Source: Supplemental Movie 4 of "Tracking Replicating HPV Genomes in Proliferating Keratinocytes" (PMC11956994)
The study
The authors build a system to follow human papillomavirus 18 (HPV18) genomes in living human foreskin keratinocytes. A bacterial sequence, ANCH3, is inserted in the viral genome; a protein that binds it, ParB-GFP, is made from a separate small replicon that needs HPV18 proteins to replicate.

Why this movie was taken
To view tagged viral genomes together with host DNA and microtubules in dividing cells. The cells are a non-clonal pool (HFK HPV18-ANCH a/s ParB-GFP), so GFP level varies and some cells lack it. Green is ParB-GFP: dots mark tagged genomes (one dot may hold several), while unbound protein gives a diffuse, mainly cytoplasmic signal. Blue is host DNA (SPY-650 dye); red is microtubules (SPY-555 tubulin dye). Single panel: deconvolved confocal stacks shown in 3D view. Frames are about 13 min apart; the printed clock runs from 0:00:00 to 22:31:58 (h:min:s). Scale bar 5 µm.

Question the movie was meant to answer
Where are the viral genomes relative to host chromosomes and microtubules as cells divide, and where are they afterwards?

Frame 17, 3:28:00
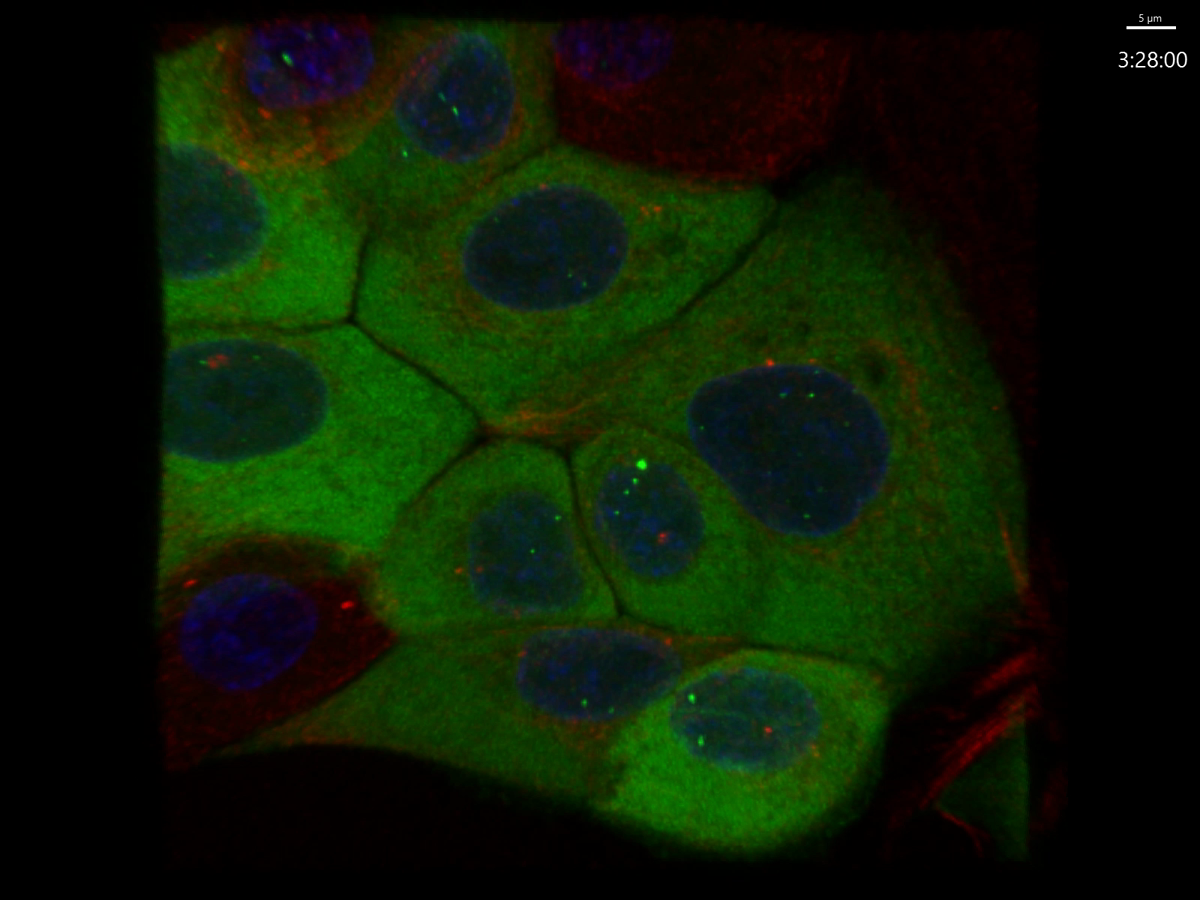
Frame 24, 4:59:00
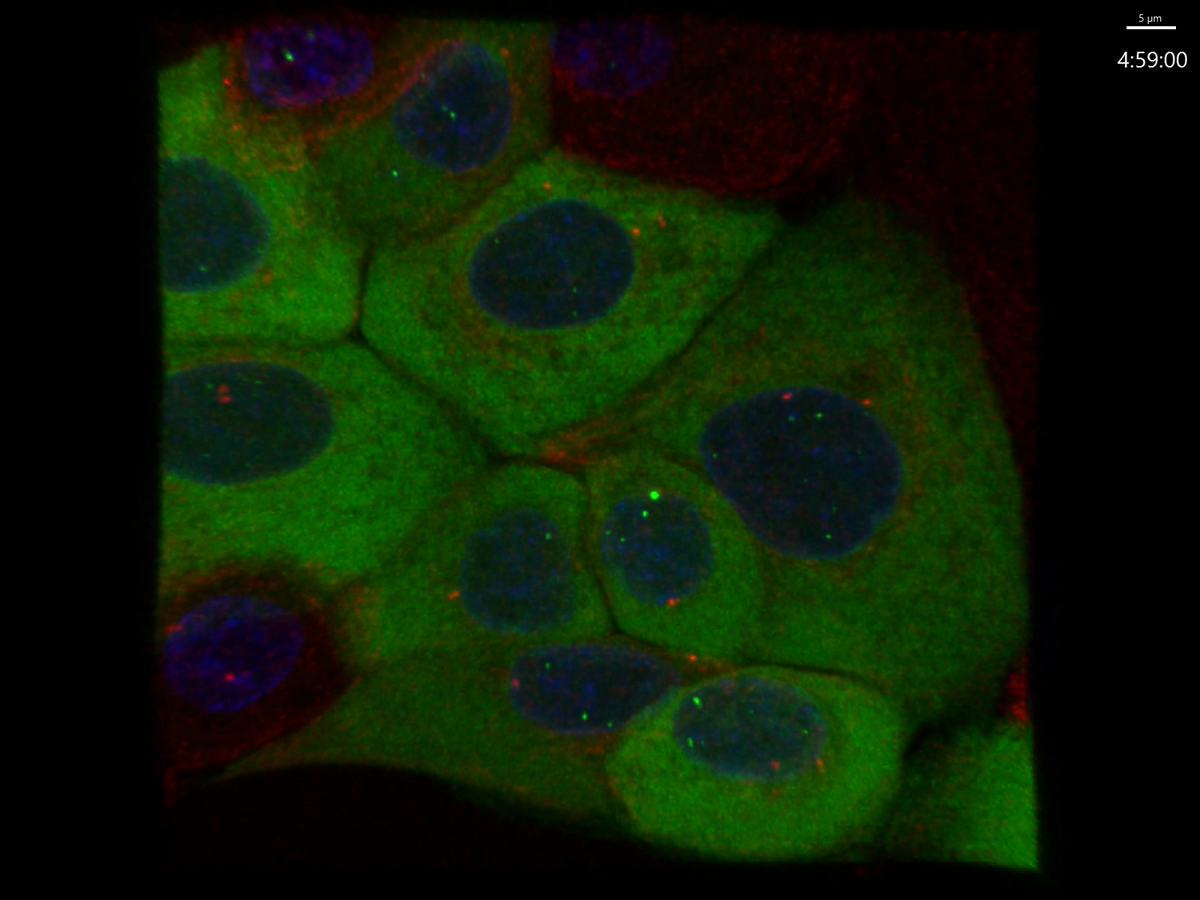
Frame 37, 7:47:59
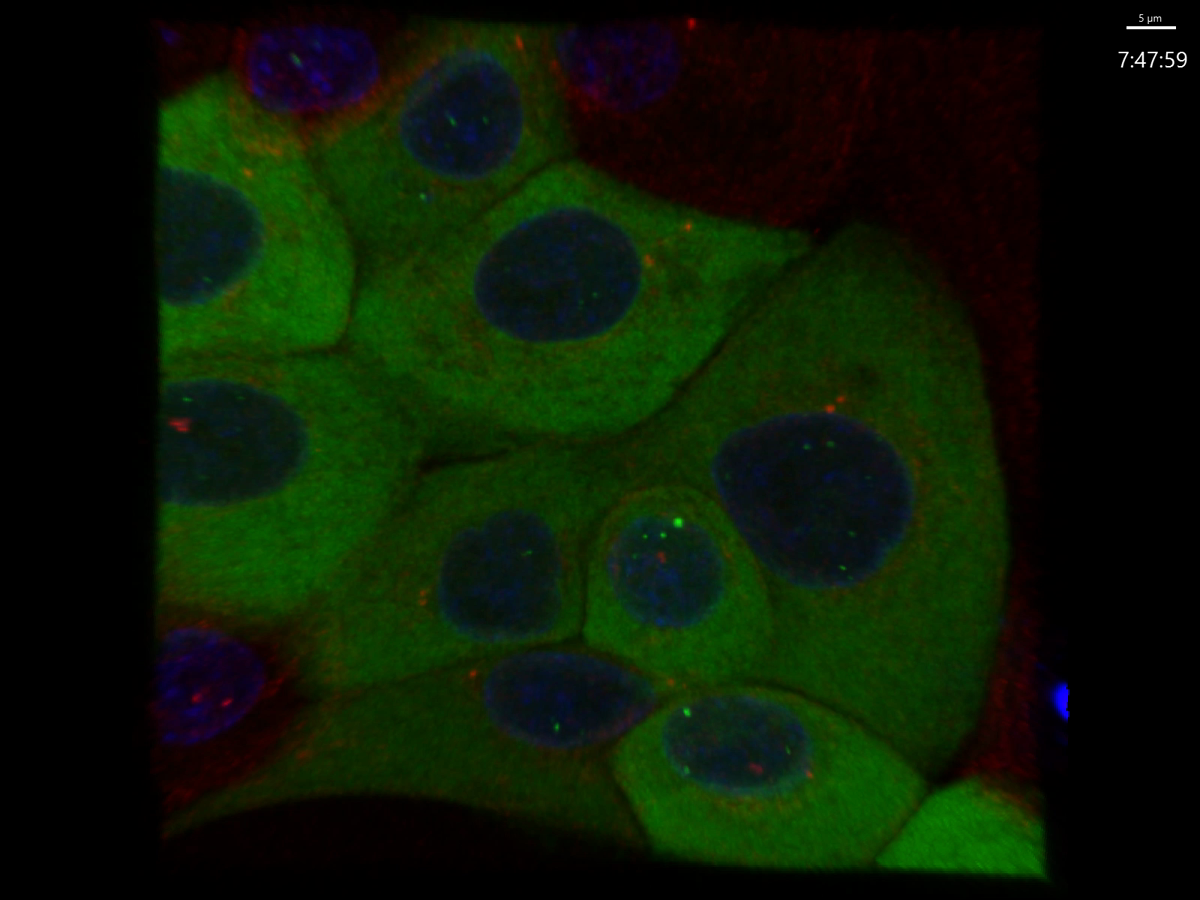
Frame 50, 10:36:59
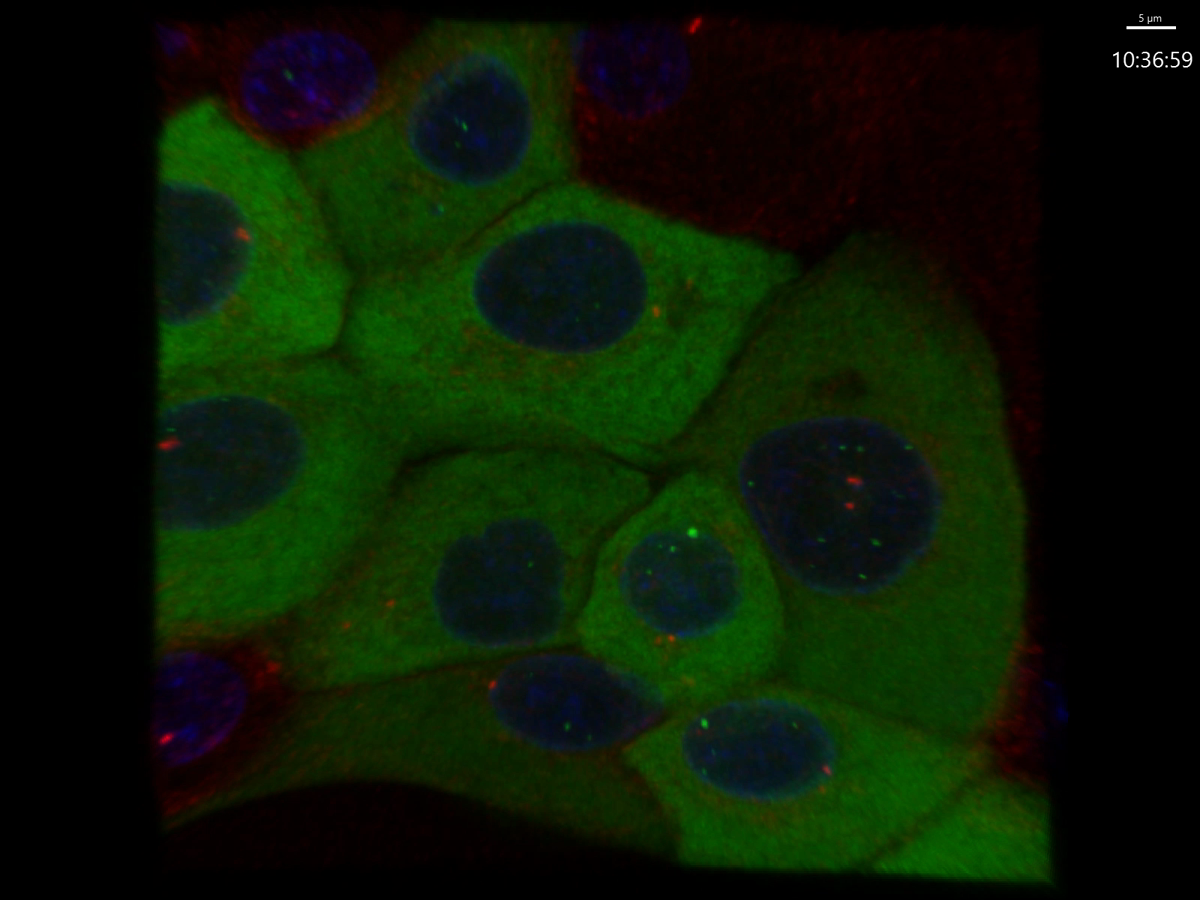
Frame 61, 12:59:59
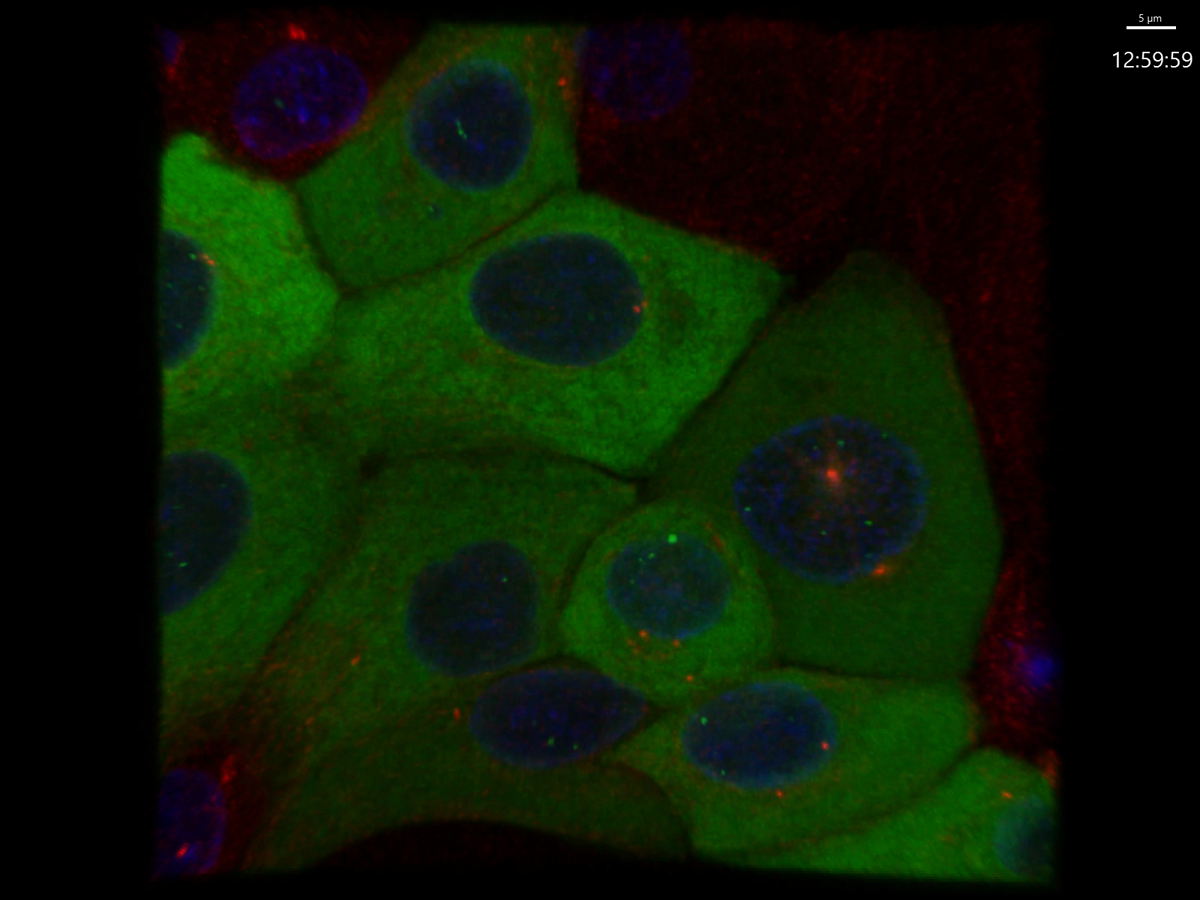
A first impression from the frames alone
Bright stranded focus paired with a small DNA-dye body for about 20 h. Seen: the brightest ParB-GFP focus stays perinuclear after division. A faint DNA-dye body about 1 µm across lies beside it, leaves the nuclear outline with it from about 15:22, and the pair later lies in a small GFP-poor zone. The tubulin spots often sit on the opposite side, so the focus is not following them. Inference: this fits a long-lived cytoplasmic DNA compartment (micronucleus or exclusome-like) holding viral genomes. An aggregate next to unrelated DNA is not excluded.

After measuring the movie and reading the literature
Viral dot travels with stray DNA body
In one of the two divisions filmed, the brightest cluster of tagged papillomavirus genomes lies beside a small stray DNA-stained body before the chromosomes separate, and such a body is again next to it at the edge of one daughter nucleus for about the last 19 hours.

What this movie cannot test comes first: depth, a membrane, centromeres, or HPV DNA in this focus. It is one focus in one cell, with no second movie.

After the first division, the brightest ParB-GFP focus lies at the rim of the smaller daughter nucleus, next to a faint DNA-dye body 1-1.5 µm across. I masked every green focus, to remove the stripes video compression puts on bright dots, and searched the whole rim. The strongest blue excess was within 2.2 µm of this focus in 90 of 92 frames, in a zone covering 7.4% of the area searched. The two misses are frames 14 and 16, when the body is emerging. The observation holds.

The pairing is older than the first reader saw. In frames 1-3, before anaphase, this focus is off the plate with a discrete DNA piece beside it, 0.6-0.8% of the plate's signal. Of 17 detections of other off-chromatin puncta in the two mitoses, none has such a piece, including equally bright ones. That argues against bleed-through. It also means most off-chromatin puncta are not like this, so no general claim follows. In frames 4-13 the pair merges with telophase chromatin; that the early and late bodies are one is inferred.

Two claims need trimming. The focus is 1.3 µm outside the nuclear outline near frame 73 but back at or inside the edge at 85, 91 and 93, perhaps by rotation. The GFP-poor zone is real and late, 0.74-0.79 of cytosol, but surrounds the focus rather than marking the DNA body. Bright tubulin spots mostly lie on the opposite side.

The best reading is a missegregated chromatin piece beside a viral cluster, later a micronucleus or bud (about 0.5). A second, unpaired off-plate piece in frame 1 and off-plate chromatin in Fig. 9A show missegregation in this system, but also that stray chromatin need not carry a focus. The dye signal seems large for a few Mb of viral DNA; the rendered display makes that weak. An exclusome is possible, since plasmid foci also form before anaphase, but here dye and ParB are side by side. A new nuclear bleb explains frames 14-71 but not the metaphase pair.

The paper counts puncta on and off DNA and shed to the cytoplasm; no DNA body is mentioned in the passages and figures seen. Filmed micronuclei, and capture of double minutes in them, are known. What is left is one live viral example, worth FISH with lamin and centromere markers.

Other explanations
1. Exclusome-like container of extrachromosomal or viral DNA, inherited through mitosis (0.18). For: pair present before anaphase and away from the midzone, as PMC10559310 reports for plasmid foci; persistent, single, one daughter. Against: dye body and ParB focus are side by side, not coincident; dye signal looks large for viral DNA alone; pair merges with telophase chromatin.
2. Bleb or herniation of the daughter nucleus, unrelated to the metaphase piece, with the focus at its neck (0.17). For: in f14-71 the body abuts the rim as a bump and emerges as the nucleus expands; f4-13 gap. Against: metaphase pair; separation from the outline in projection in several later frames.
3. Chance proximity or different depth (0.08). For: one projection, n = 1. Against: 90 of 92 frames while the focus ranges 32 x 69 px relative to the nuclear centroid.
4. Bleed-through, codec or deconvolution artefact (0.03). Against: 0 of 17 controls, including equally bright puncta.
5. ParB-GFP aggregate without viral DNA beside stray chromatin (0.04). Not excluded: no FISH here.

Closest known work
Nearest opened: PMC2851613 (passages read): micronuclei and nuclear buds filmed in HeLa, kept up to a cell cycle, citing earlier work on double minutes entrapped in micronuclei; differs: no viral genome. 
PMC10559310 (opened, passages): exclusome; plasmid foci kept in the cytoplasm, mitotic ones formed mainly before anaphase, asymmetrically partitioned; differs: transfected plasmid, DNA coincident with focus, envelope stained. 
PMC11956994 (source, opened): cytoplasmic loss of HPV18 puncta; differs: no DNA body, no long follow-up. 
Abstract only: PMC3206950 (interphase budding; herniation after viral proteins), PMC12857182 and PMC10307639 (ecDNA or fragments missegregated or clustered), PMC13037410 (beta-HPV E6 increases micronuclei). 
Bienkowska-Haba et al. (ref. 12) was not found; known only through the source text. 
Left as new: one live example of a tagged HPV18 focus next to stray DNA from metaphase through most of the next interphase. The search covered only titles and abstracts of open PMC papers.

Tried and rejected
Body picking in checks mixed body, rim and focus stripes; a check's mask was too tight in f15-60 and its ratios are discarded. Replaced by the masked whole-rim test. A check's survey of cytoplasmic foci was unusable (fixed threshold counted dim nuclei as bodies); replaced by off-chromatin puncta in both mitoses. Body-specific GFP exclusion rejected. Permanent departure from the nuclear outline at 15:22 rejected. Focus-specific fading not established. Repeated frames excluded (minimum mean difference 2.5). A general claim about cytoplasmic puncta was dropped: 0 of 17 control detections have a body.

